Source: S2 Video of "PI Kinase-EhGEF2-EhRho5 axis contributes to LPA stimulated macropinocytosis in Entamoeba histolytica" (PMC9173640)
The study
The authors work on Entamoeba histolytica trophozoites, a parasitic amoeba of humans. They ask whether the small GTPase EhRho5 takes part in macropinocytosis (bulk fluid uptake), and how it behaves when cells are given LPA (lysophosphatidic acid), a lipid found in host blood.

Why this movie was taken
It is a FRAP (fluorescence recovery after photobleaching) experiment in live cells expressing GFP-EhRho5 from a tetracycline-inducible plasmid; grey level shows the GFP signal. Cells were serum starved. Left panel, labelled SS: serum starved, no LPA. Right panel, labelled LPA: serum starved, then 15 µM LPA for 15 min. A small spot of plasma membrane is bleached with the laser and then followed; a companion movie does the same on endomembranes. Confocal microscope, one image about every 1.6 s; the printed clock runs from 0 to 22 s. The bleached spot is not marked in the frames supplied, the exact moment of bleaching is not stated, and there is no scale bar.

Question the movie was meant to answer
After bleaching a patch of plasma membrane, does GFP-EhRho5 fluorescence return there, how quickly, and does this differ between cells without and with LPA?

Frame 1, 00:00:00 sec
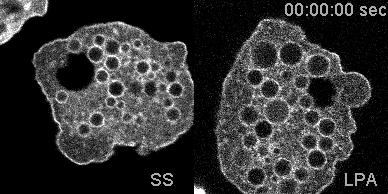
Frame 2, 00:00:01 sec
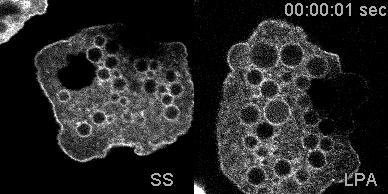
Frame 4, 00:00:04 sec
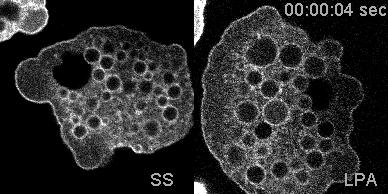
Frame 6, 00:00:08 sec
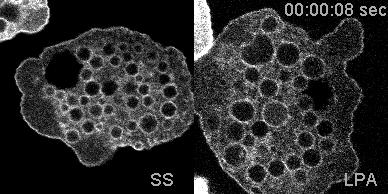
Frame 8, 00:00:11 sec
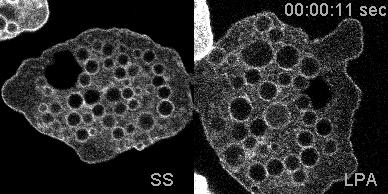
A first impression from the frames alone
Rims of separate vacuoles in the bleached zone regain EhRho5 within seconds, which points to cytosolic exchange. Seen: the bleach erased or strongly dimmed vacuole rims as well as surface rim. Dim rings are back by 3-4 s and clear rings lie in the same zone by about 9-12 s in both cells. In the LPA cell, the vacuole beside the dark compartment keeps its place and can be followed approximately. Inference: a vacuole not continuous with the plasma membrane cannot be refilled by sliding along the surface, so protein must arrive from cytosol, by vesicle fusion or through membrane contacts. This is an internal control for a question the notes left open. Established: Rho proteins can shuttle through cytosol bound to RhoGDI. Caveat: unbleached vacuoles may drift in, especially in the starved cell.

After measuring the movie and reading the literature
Bleached vacuole rims refill within seconds
In a parasitic amoeba, the laser-darkened membranes of a handful of internal vacuoles partly regained a signalling protein within seconds, as the paper had already measured on such vacuoles; the route it takes is inferred, not shown.

The question is whether EhRho5 on vacuole membranes inside the bleached area returns within seconds, and whether that proves supply from the cytosol.

The tests that would settle the route were not done and cannot be done with these movies: no z-stacks, no whole-versus-half rim bleach, no lipid-site mutant, no RhoGDI loss. The route is therefore inferred.

The return itself is seen. In this movie 2 of 2 vacuoles that can be followed through the bleach regain rim signal. In the LPA cell the rim falls from 137 to 42 and reaches 76 by frame 6 and 84 by frame 8; in the starved cell it goes from 140 to 51 and then only to about 75, a modest rise partly hidden by general fading. Small rings also appear in the fully dark zone of the starved cell, but they cannot be identified just after the bleach. Far vacuoles show no matching dip and recovery. Some grazed neighbours barely recover.

The proposed internal control is weaker than stated. Both followed vacuoles were only partly bleached. They cannot refill along the cell surface, but could refill along their own membrane, including parts out of focus. In the LPA vacuole every side gains signal, which argues against simple reshuffling within the visible ring. The better test is the endomembrane movies, where the whole rim in view was bleached: 3 of 3 reliably measured vacuoles recover in place, with half-times of 2.6 to 3.6 s. Against a universal rule, a dark body in S7 still lacks a clear rim at frame 16. Cytosolic exchange remains the likeliest main route, at about 70%.

I also asked whether rims simply follow nearby cytosol, which would make the recovery time partly a transport time. The result is mixed: the rim/cytosol ratio is fairly steady in the two vacuoles here with one definition of cytosol but not with another, and in only 1 of 4 companion vacuoles. It stays a caution.

The source paper already contains the finding. It bleaches endomembranes deliberately, plots recovery, and gives vesicle half-times of 3.7 s with LPA and 4.6 s without. It tabulates fits, tests wortmannin, and reads recovery as cycling from a cytosolic to a membrane pool, with fusion or lateral diffusion as possible slower routes. Yeast Cdc42 shows why lateral movement needs its own test.

Verdict: a real observation, repeated in the paper's own companion movies, and already reported. Left as new is only that bystander vacuoles in S2 behave the same way.

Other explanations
1) Spread along the vacuole's own membrane from unbleached parts, including out of plane: about 25% as a major contributor. For: partial bleach; with lipid-anchor diffusion of 0.1-0.2 um2/s (yeast Cdc42) and a radius near 2 um, several seconds is plausible (my estimate). Against: all in-plane sectors of V1 rise; a confocal bleach normally extends through depth (not measured here). The first reader's 'internal control' excludes only sliding along the cell surface.
2) Unbleached vacuoles moving in: about 5% for V1 and S3, 15% for SS_a, perhaps 35% for the two small starved-cell rings.
3) Vesicle fusion or membrane contacts as the main route: about 10%; not resolvable at 1.6 s. The paper offers fusion or lateral diffusion for its slow phase.
4) Cytosol blur read as rim: about 5% for V1 and S3 (rim above cytosol, lumen dark), higher, perhaps 25%, for SS_a.
5) Exposure or display change: excluded by far vacuoles.
Rivals 1-3 can act together, so figures do not sum to one.

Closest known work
Nearest, opened: PMC9173640 (the source): same protein, vacuole rims, recovery in seconds and cytosolic-exchange reading. What is left as new is only that collateral vacuoles in S2 also recover, and an untested caution about cytosolic resupply. PMC4383620 (opened, passages): fission-yeast Cdc42 recovers mostly by lateral diffusion; plasma membrane, not vacuoles. PMC3542069 (opened, passages): modelling of Rho GTPase membrane/cytosol cycling including GFP-Rac bleaching. PMC9105003 (opened, passages): review on separating transport-limited from binding-limited FRAP; general. Not opened: an EhRab35 study, seen only as an abstract quoted in the response file, reporting FRAP of vacuolar EhRab35 and exchange with a soluble cytosolic pool in the same amoeba.

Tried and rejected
A 'far control' track at (237,107) landed on cytosol texture and was dropped. V1 frame 15 slipped. The S8 DMSO vacuole is poorly fitted in both attempts. Late S3 LPA frames fail where the overlay circle meets the clock. S3/S8 cytosol rings are contaminated by overlay circles and neighbours. The paired rim/cytosol test depends on the cytosol definition and is positive in a minority of companion vacuoles, so my earlier stronger wording about lockstep recovery is withdrawn. Some grazed neighbours do not recover: V4 91,82,85,77,78,84,75 and the top vacuole 84,82,81,88,87,91 in frames 2-8 and 2-7. A loss test on an unbleached neighbour (13% fall; far vacuoles -7% to +13%) is inconclusive because it was itself grazed. Searches for closer open papers found none.

